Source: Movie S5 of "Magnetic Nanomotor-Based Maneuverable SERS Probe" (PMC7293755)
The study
The authors build rod-like magnetic probes (MNM-SPs), about 1.3-2.3 µm long on average before silver is added: chained Fe3O4 nanoparticles coated with silica and decorated with silver nanoparticles for surface-enhanced Raman sensing. They steer them with external magnetic fields and test them as sensors in solution and in cultured cells.

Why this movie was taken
It belongs to the single-cell experiments, in which a probe is taken up by a living cell (human HepG-2 line in the matching figure) and a rotating magnetic field is applied. It appears to be plain transmitted-light microscopy (40x air objective, CCD camera about 25 fps), with no fluorescent marker. A title card comes first, then clips labelled by field frequency (the last is 12 Hz; the other values are not known here). The matching figure used 20 mT. A yellow arrow labels the MNM-SP, orange curved arrows around "B" denote the rotating field, and the text mentions a red dotted circle added by the authors. Many frames are repeats; no clock is visible in the frames supplied. Scale bar 10 µm.

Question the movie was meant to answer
How do the probe inside the cell, and the cell around it, behave under rotating fields of different frequencies?

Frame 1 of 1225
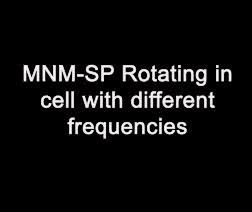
The system is a living human cell, probably of the HepG2 liver-cancer line used in the matching figure, said to have taken up a magnetic rod one to a few micrometres long. Cells generally engulf objects this size by actin-driven membrane folding, macropinocytosis or a phagocytosis-like process, which would leave the rod in an endosome or lysosome. That is not certain: magnetic wires of similar length in fibroblasts and HeLa cells lay free of any membrane [PMC4728338]. Around the rod lies a crowded, viscoelastic cytoplasm of actin, microtubules, intermediate filaments and organelles, which motors keep stirring.

The rotating field pulls the rod's chained Fe3O4 core into line, and the cell's interior resists. If magnetic torque exceeds that resistance, the rod turns in step with the field. Viscous drag grows with speed, so above a step-out frequency the rod should rock back and forth. In those earlier cells this happened above 0.01-1 rad/s, under 0.2 Hz, at 14 mT [PMC4728338]. An elastic cage or tether could make the rod rock even at low frequency. Raising the frequency therefore probes local mechanics, and the cell's outline and granules can show whether it is disturbed.

This opening card shows no cell or probe, so uptake, rotation and the cell's health all remain to be seen.

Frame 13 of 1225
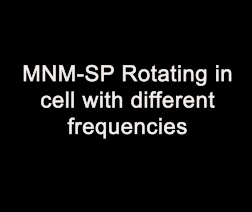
The cell and its probe are still out of view: the title card has held unchanged since the first frame, so this interval carries no evidence about uptake, rotation or the cell's response, and the earlier expectations stand untested.

When the cell appears, two comparisons will matter most. The first is whether the rod turns through full circles or only rocks about a fixed angle, since full turns would mean that its compartment and the surrounding cytoskeleton yield to the magnetic torque, whereas rocking could mean either elastic restraint or slipping behind the field. The second is whether neighbouring granules and the cell margin move with the rod, which would show how far the cytoplasm transmits the stirring. A rod merely stuck to the outer membrane could also rotate, so its position over the cell body will not by itself prove that it is inside.

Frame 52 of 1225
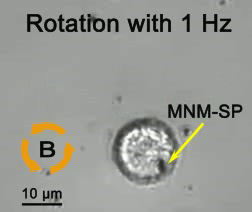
The cell now comes into view as a compact sphere about 16 µm across, holding a dark probe in its outer cytoplasm, just inside the margin. HepG2 cells usually spread flat when attached, so this one is probably in suspension or only weakly adherent, with cortical actin tension rounding it up. Rounding for division or from stress is also possible. Its smooth outline without obvious blebs argues against gross damage, and its coarse granularity fits a cytoplasm packed with organelles and vesicles.

The probe's blurred profile is roughly 3 µm long, above the average bare-rod length, so silver coating, blur or a small cluster may enlarge it. Its off-centre seat would fit an endosome held away from the nucleus, though a rod pressed on the cell's upper or lower surface would look the same.

The label says the field turns at 1 Hz, but one view gives only one orientation, so rotation is not yet shown.

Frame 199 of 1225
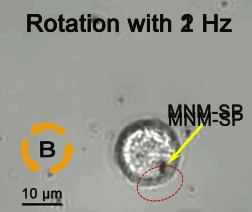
The probe rocks with the 1 Hz field and takes the whole cell with it, so the cell grips it firmly enough to pass on the magnetic torque. Over about 0.4 s the rod leans in the drawn field direction, from roughly 70° to 115°, then jumps within about 0.1 s to a lean of about 40-80°. This happens twice per field turn, over a total range of about 80°. The granules throughout the cell turn with it, by about 10° in one half of the cycle and 3-4° in the other, and recoil each time the rod jumps.

A steadily synchronous rod would pass evenly through all angles, so this one is held back. The cell's simultaneous recoil suggests that an elastic restraint, in the cytoskeleton, the membrane or the cell's weak attachment, winds up and is released. Rocking at twice the field frequency is what an elastic gel predicts [PMC4728338]. The rod shortens and blurs during the jump, however, so a quick forward flip through a tilted pose cannot be excluded.

The cell shows almost no net turn over these six seconds. It stays round and unblebbed, and its slight sideways shift is shared by surrounding particles, so it is not migration.

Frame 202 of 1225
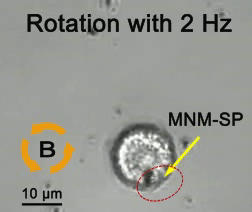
The cell carries its probe in a different place as the 2 Hz clip opens. The dark body, probably the same rod although the authors' arrow ends beside it, sits 2-3 µm further along the cell's rim at a similar distance from the centre, and the granules around it look rearranged. This step spans a cut of unknown duration, so it is not movement over a fraction of a second.

The rod has moved by roughly 20° around the cell. The granule pattern seems to have turned the same way by no more than about 15°, possibly only a few degrees, so a roll of the weakly held cell probably explains part of the shift. The remainder could mean that the probe's compartment slid or worked loose through the outer cytoplasm, or that the rod was caught in another phase of its motion; a change of focus could add to the difference in granules. Two views cannot yet show how the rod behaves at 2 Hz. The cell remains round and unblebbed, so nothing suggests gross damage.

The dotted outline encloses the probe and nearby cytoplasm.

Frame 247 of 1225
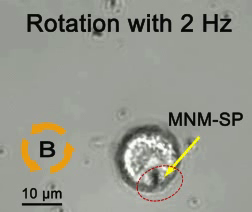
The probe now turns end over end in the cell's outer cytoplasm, in step with the 2 Hz field. Views 0.12 s apart show it advancing by about a quarter turn each time in the drawn field direction, as a synchronous rod should, and alternate views drift slowly through the angles together. A rod merely rocking would send the two sets of views in opposite directions. The grip that held it at 1 Hz has therefore yielded. Because the field is now faster, viscous drag cannot have been what held the rod back before; the restraint was more likely elastic or particular to its former seat.

The rod's centre also circles, roughly 0.4 µm in radius and about once per field turn. Returning once per full turn rather than every half-turn means its two ends are not equivalent to the cell: the pivot lies off centre, or one end drags more.

The whole cell still answers, its granules rocking to and fro by several degrees at about the field frequency. The stirring is therefore not confined to the probe's neighbourhood, although the cell does not spin. It stays round and unblebbed, and its slow displacement is drift shared with surrounding debris. This coupling would fit an internal rod but also one firmly bound to the surface.

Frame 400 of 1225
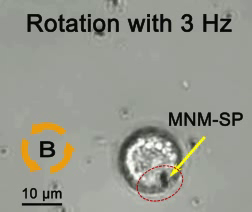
The probe keeps turning end over end as the field goes from 2 to 3 Hz, so the cell's outer cytoplasm still offers too little resistance to break its step. At both frequencies the rod passes through all orientations, at the pace and in the direction of the field. No stall or slip is evident.

The cell rocks with it, by about 7° in total at 2 Hz and less, about 4°, at 3 Hz. A body that viscous medium or soft adhesions hold back would rock less as each push becomes shorter, so the fall in amplitude probably reflects drag on the cell rather than loss of magnetic torque on the rod.

Across the clip change the probe appears 1-2 µm further along the rim. The granule pattern turns the same way, about 15° in the drawn field direction, which would carry a probe at this depth about 1.3 µm. The cell therefore rolled during the unrecorded gap with its probe aboard, rather than letting the compartment slide far; whether the field drove that roll is unknown. Bright granules also look coarser, probably through a focus change. The margin remains round and unblebbed, without gross damage over these short clips.

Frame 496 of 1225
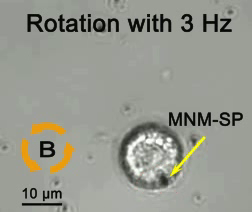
The cell keeps its probe turning steadily through the rest of the 3 Hz clip, about a dozen field turns. The rod passes through every orientation in the drawn direction and at the field's pace, so its immediate surroundings flow or slip around it instead of winding up. It nevertheless stays in one seat, its centre circling within about 1 µm. Rotation is thus free while translation is not, as expected if the rod spins inside a soft pocket that is itself anchored.

The rod looks narrow in some poses and broad and blurred in others. It covers more than 40° in a single frame at this speed, so motion blur contributes, and tilting out of the plane may add. Its compact profile about 1 µm nearer the margin at the end is within the range of this circling, so it need not mean that the probe has moved on.

The whole granule pattern still rocks by about 4° at the field frequency, so some torque continues to reach the cell as a whole, but granules keep their positions relative to one another and no stirring accumulates. The cell remains round and unblebbed, and its slight displacement is drift shared with nearby debris.

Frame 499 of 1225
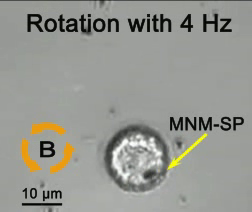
The cell holds its probe in nearly the same sector of outer cytoplasm across the change to 4 Hz. The rod, compact and close to the margin at the end of 3 Hz, now lies lengthwise, about 3 µm long and more nearly parallel to the rim, with its centre roughly 2 µm deeper. Since the rod has been circling off centre, this is probably largely another phase of that turning, with some resettling possible during the gap; its recovered length shows that the compact profile was blur or tilt, not a change in the rod.

The cell's distinctive bright granules keep their arrangement and have turned only a few degrees, so large whole-cell rolling is excluded here. The field label marks a cut of unknown length, so this step gives no speed and does not yet show turning at 4 Hz.

The cell's sideways shift of about 3.5 µm is shared by nearby debris, so it is not migration. Its margin stays round and unblebbed.

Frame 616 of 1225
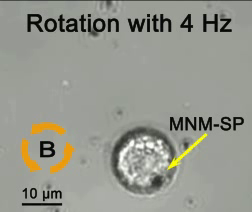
The probe turns in step with the 4 Hz field, so neither cytoskeletal resistance nor the greater drag has stalled it. In views 0.12 s apart the rod creeps through its full range of orientations by only about 7° a time, against the drawn field direction. Nothing would drag a rod slowly backwards; one keeping step at 4 Hz advances just short of a half-turn between such views and, with ends that look alike, appears to do exactly this.

Its centre supports that reading: it alternates between two places up to about 1.5 µm apart in successive views, as an off-centre rod does on successive half-turns. The deeper seat at the start of the clip was one phase of this circling. The compartment therefore lets the rod spin freely about a point nearer one end while holding that point in place.

The cell as a whole still trembles by about 3° as the rod turns, less than at 3 Hz, and shows little net rotation. Bright granules across the cell keep their pattern, so the cytoplasm is not being mixed. The margin remains round and unblebbed, without visible damage.

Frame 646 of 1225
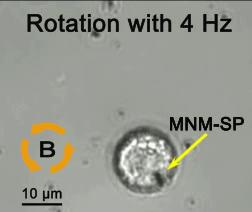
The probe keeps step with the 4 Hz field to the end of this clip. The rod passes from a compact, blurred profile to lying nearly along the rim, then on to roughly radial, narrower and sharper. This apparently slow sweep, about 90° against the drawn field direction, continues the earlier creep of about 7° per 0.12 s: nearly a half-turn has passed between one view and the next. The real motion is therefore about five full turns in 1.2 s, and the smoothness of the sweep shows how regularly the rod turns.

Such regularity argues against a rod catching and slipping in a cytoskeletal mesh, as it seemed to do at 1 Hz, and for rotation in a well-lubricated pocket. The centre still alternates between two positions, up to about 1 µm apart, with successive half-turns, so the pivot remains off centre.

The cell body answers with a tremor of only a few degrees. Its bright granules hold their pattern, and the margin remains round and unblebbed.

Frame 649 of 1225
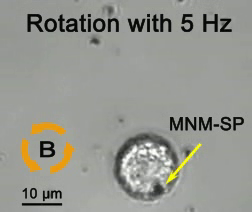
The cell keeps its probe in nearly the same seat as the field steps from 4 to 5 Hz. The dark rod, narrow and nearly radial at the end of 4 Hz, now appears shorter, broader and blurred, with its centre moved less than 1 µm relative to the cell. That profile fits a tilt out of the plane, or a fast turn smeared within one exposure. The label marks a cut of unknown length, so it gives no speed and cannot yet show turning at 5 Hz.

The large bright granules across the cell keep their arrangement, so the cell has not rolled, and the probe's compartment is probably still confined by the same patch of cytoskeleton after the earlier swings. The granular arc on the side away from the probe looks more broken up, which could be organelle movement or slight refocusing. The cell's shift of nearly 2 µm is shared by nearby debris, and its margin remains round and unblebbed.

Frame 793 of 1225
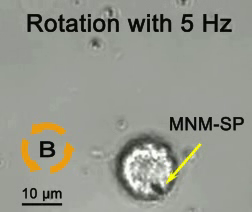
The probe turns in step with the 5 Hz field throughout this clip, almost thirty turns, so the faster drag still has not stalled it. In views 0.12 s apart it advances in the drawn direction by about 36° beyond each half-turn, and the same series of poses returns every 0.6 s, three field turns, without losing phase. The near-radial, leaning and compact poses are all stages of this rotation. The rod's centre circles once per turn within about 1 µm, so its pocket keeps hold of it while letting it spin.

The response has also become more local. Granules more than about 3-4 µm from the probe show hardly any movement at the field frequency, and the cell body rocks by only about 2°, a small fraction of its swing at 1 Hz. The rod thus turns freely while the cell, slowed by viscous drag and adhesion, scarcely has time to follow each push.

The granules merge into a brighter mass and the margin thickens, but nearby debris gains rings at the same time, so this is a focus change rather than organelle rearrangement. That also makes refocusing the likelier cause of the broken granular arc at the start of 5 Hz. The cell remains round, with no clear blebs.

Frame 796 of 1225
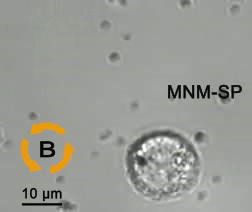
The record jumps here to a cell that may or may not be the one followed so far, so the frequencies on either side should be compared with caution. This cell is about 18 µm across against roughly 16.5 µm before, and its granules cannot be matched to the earlier pattern at any rotation. A different focal level could explain much of both differences, and several particles around it lie in a similar arrangement to before, so the same cell after a long gap, rolled and refocused, is plausible. Swelling or probe transport across the cell within three frames is not.

A compact dark body, 2 to 3 µm long, sits among bright granules in the outer cytoplasm on the opposite side. It is probably the probe, perhaps in an endosome or lysosome, but no arrow marks it yet and a similar dark particle lies just outside the cell. A ring-like structure across the cytoplasm may be a vacuole.

The cell is nearly round without obvious blebs. No frequency is shown, and turning is untested here.

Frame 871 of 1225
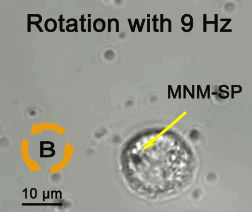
The probe turns end over end at 9 Hz, in step with the field, so this cell's outer cytoplasm lets it spin as freely as it must at nine turns a second. The arrow identifies the dark body among the bright granules as the rod. Between views 0.12 s apart it advances by about 29° beyond two half-turns, in the drawn direction, as expected for synchrony, and it passes through every orientation without lingering or reversing.

Its centre travels round a circle of roughly 0.7 µm radius once per field turn, a wider path than the rod followed at lower frequencies. The pivot is therefore well off centre, and the compartment must have room for that sweep, which suits a fluid-filled or very soft pocket better than a tight mesh. Bright patches beside the rod change with its pose and recur, through masking or recoil of nearby organelles.

Beyond a few micrometres the cell hardly responds: the vacuole-like ring stays put and the whole granule pattern rocks by only 1-2°. The cell remains round without clear blebs, and its shift is shared with the debris.

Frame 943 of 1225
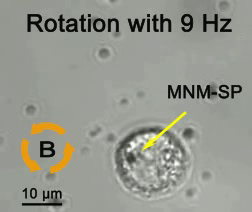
The cell keeps accommodating the probe at 9 Hz for almost 3 s, about 26 field turns, without the rod losing step. It repeats the same succession of poses in the drawn direction, tilted, nearly upright, leaning against the rim, with no slip in phase from start to finish. Rocking, which would retrace its poses, does not fit.

The centre shifts inward when the rod is upright and outward near the rim, by 1 to 2 µm across, and returns once per full turn rather than once per half-turn. That shows true end-over-end rotation of a rod with unequal ends, or one held nearer one end, in an elastic or fluid-filled pocket.

Nearby bright patches return with each pose, while the vacuole-like ring and the rest of the granules keep their places. The cell body rocks by only 1-2° and has turned by no more than about a degree over the whole clip, so dozens of rotations have neither spun it nor accumulated any visible stirring. The margin stays round and unblebbed; the cell's slight shift is drift shared with debris.

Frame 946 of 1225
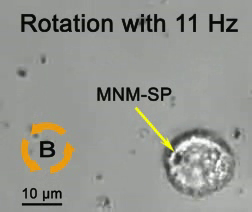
The cell probably still holds its probe in the same pocket as the record moves to 11 Hz. Relative to the cell centre, the dark rod keeps nearly the same direction and distance, about 5.5 µm out. The coarse granules also remain concentrated on the opposite side, and the diameter is still about 17 to 18 µm. This is therefore probably the cell from 9 Hz, although the debris pattern is new and another cell cannot be excluded. If it is the same one, many turns of the field have neither dragged the probe's compartment along the rim nor spun the cell, as expected if elastic cytoskeleton and crowded organelles hold it in place.

The rod now leans the other way, but the cut is of unknown length, so turning at 11 Hz is not yet shown. The brighter inner rim and sharper debris point to refocusing rather than cortical remodelling. The margin remains nearly round without clear blebs, so gross damage is not evident.

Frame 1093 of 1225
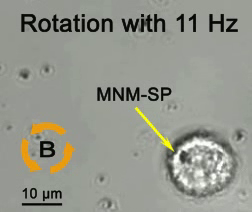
The probe keeps step with the field at 11 Hz for nearly 6 s, about 65 turns, so the greater drag has not stalled it. Between views 0.12 s apart the rod falls about 65° short of a whole number of half-turns, just as a synchronous rod should at this speed, and it visits every orientation. Its centre circles once per field turn with a radius of about 0.4 µm, within one stable seat.

This speed is hard to reconcile with a rod embedded directly in ordinary cytoplasm. Magnetic wires of similar length in fibroblasts and HeLa cells fell out of step above 0.01-1 rad/s at 14 mT [PMC4728338], whereas 11 Hz is about 70 rad/s. A somewhat stronger field and a stubbier rod would narrow the gap, but probably not close it, so the rod may turn in a watery vesicle, or in fluid at the cell surface.

The rod rarely looks long and narrow, since at this speed it sweeps up to about 160° in one 40 ms frame; tilt may add. The bright streak and granules across the cell persist, and the cell body trembles by only about 1°. The margin stays round and unblebbed.

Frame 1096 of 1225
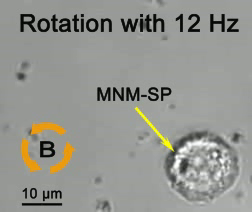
The same cell probably still holds its probe in the outer cytoplasm as the field steps from 11 to 12 Hz: its size is similar, its granule pattern can be matched, and much of the nearby debris, including the dark particle beside it, persists across the cut. Relative to the cell's centre, the rod keeps nearly the same depth, about 4.6 to 4.8 µm out, but sits some 2 µm further along the rim and now appears longer, roughly parallel to the adjacent margin.

The granules have turned the same way by about 14°, in the drawn field direction, so the weakly held cell rolled during the gap and carried the probe a little over 1 µm along. The probe's off-centre circling can supply the rest, without its compartment having to slide through the cytoplasm. The gap is unrecorded, so neither the roll's speed nor its cause is known, and turning at 12 Hz is not yet shown.

A smoother, granule-poor band now shows at the margin away from the probe. The debris has also lost its rings, so refocusing is likelier than organelle retreat, though a broad, shallow bleb cannot be excluded. The cell remains nearly round, without evident gross damage.

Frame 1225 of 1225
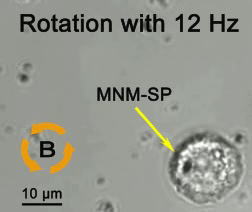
At 12 Hz the probe still turns end over end in step with the field, so no step-out is reached over about 60 turns. Between views 0.12 s apart it appears to move about 22° against the drawn direction, as a synchronous rod with similar ends should, and it runs through the whole range of angles several times. It appears most often nearly parallel to the rim and crosses other angles more quickly, so its turning may be somewhat uneven, although nearby granules could bias that impression.

Its centre circles once per field turn, ranging up to nearly 2 µm along the rim. The probe thus remains in an elastic or fluid-filled pocket with an off-centre pivot. Keeping step at this speed implies very low resistance around the rod, which fits fluid in a vesicle or at the cell surface better than direct contact with dense cytoplasm.

The cell body rocks by no more than 2-3°. It also turns slowly, by about 5° in the drawn field direction over the clip, perhaps a small leak of torque to a weakly held cell, though other drift is possible. Granules keep their pattern, and the smoother marginal band does not grow, arguing against an expanding bleb. No stall or gross damage appears; uptake and longer-term viability remain untested.

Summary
A rounded human cell, probably HepG2, holds a magnetic rod in or on its outer cytoplasm, and the field's torque turns the rod and, weakly, the cell. Times assume real-time playback at 25 frames per second.

After the title, at 1 Hz (about 2-8 s), the rod rocked over about 80°, winding up and jumping twice per field turn, and the whole cell rocked with it by about 10°. From 2 Hz (8-14 s) through 3 Hz (14-20 s), 4 Hz (20-26 s) and 5 Hz (26-32 s) the rod turned end over end in step with the field. The cell's rocking shrank to about 7°, 4°, 3° and 2°. Near 32 s the record jumps, possibly to another cell. There the rod kept step at 9 Hz (to 38 s), 11 Hz (38-44 s) and 12 Hz (44-49 s), with cell rocking of only 1-3°.

Within clips the rod kept its seat, its centre circling about once per turn over 1-2 µm. Across two cuts (2 to 3 Hz, 11 to 12 Hz) the cell had rolled about 15° in the field direction. Granules were not mixed, and the cells stayed round without clear blebs.

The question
The movie answers most of it. The rod rocks against a restraint at 1 Hz (frames 52-199) and turns synchronously at every labelled frequency from 2 to 12 Hz (frames 202-1225). At each, its apparent angular steps match the labelled frequency and direction, all orientations occur, and no stall is seen. In the authors' companion movie, rods in plain water at 1-12 Hz show the same signature.

The cell does not spin continuously with the field, but its body rocks at the field frequency. From 2 Hz upward this falls roughly in inverse proportion to frequency, as viscous resistance to short pushes would produce. By 5 Hz almost all visible motion lies within a few micrometres of the rod.

The possible change of cell near frame 796 weakens comparison of low with high frequencies. Step-out frequency, internal location and longer-term viability remain untested.

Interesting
First, the rod keeps step up to 12 Hz, about 75 rad/s, whereas magnetic wires free in fibroblast and HeLa cytoplasm lost step above 0.01-1 rad/s at 14 mT [PMC4728338]. The rod may spin in a watery vesicle or at the cell surface. Rod shape, magnetisation and field differ, so confidence is moderate. Labelling LAMP1 and plasma membrane while rotating would test it.

Second, the rod is hindered at the lowest frequency but free at higher ones. Drag would do the opposite, so an elastic tether or tight seat probably held it at 1 Hz and gave way before 2 Hz, where it also sits 2-3 µm away. Confidence is moderate. Returning to 1 Hz afterwards, and depolymerising actin, would decide.

Third, the centre circles about once per full turn, showing that the rod's ends are not equivalent. One end may be gripped or thicker, or the rod may tilt. This off-centre push could also be what rocks the cell. Confidence is low. High-speed three-dimensional tracking would separate these.

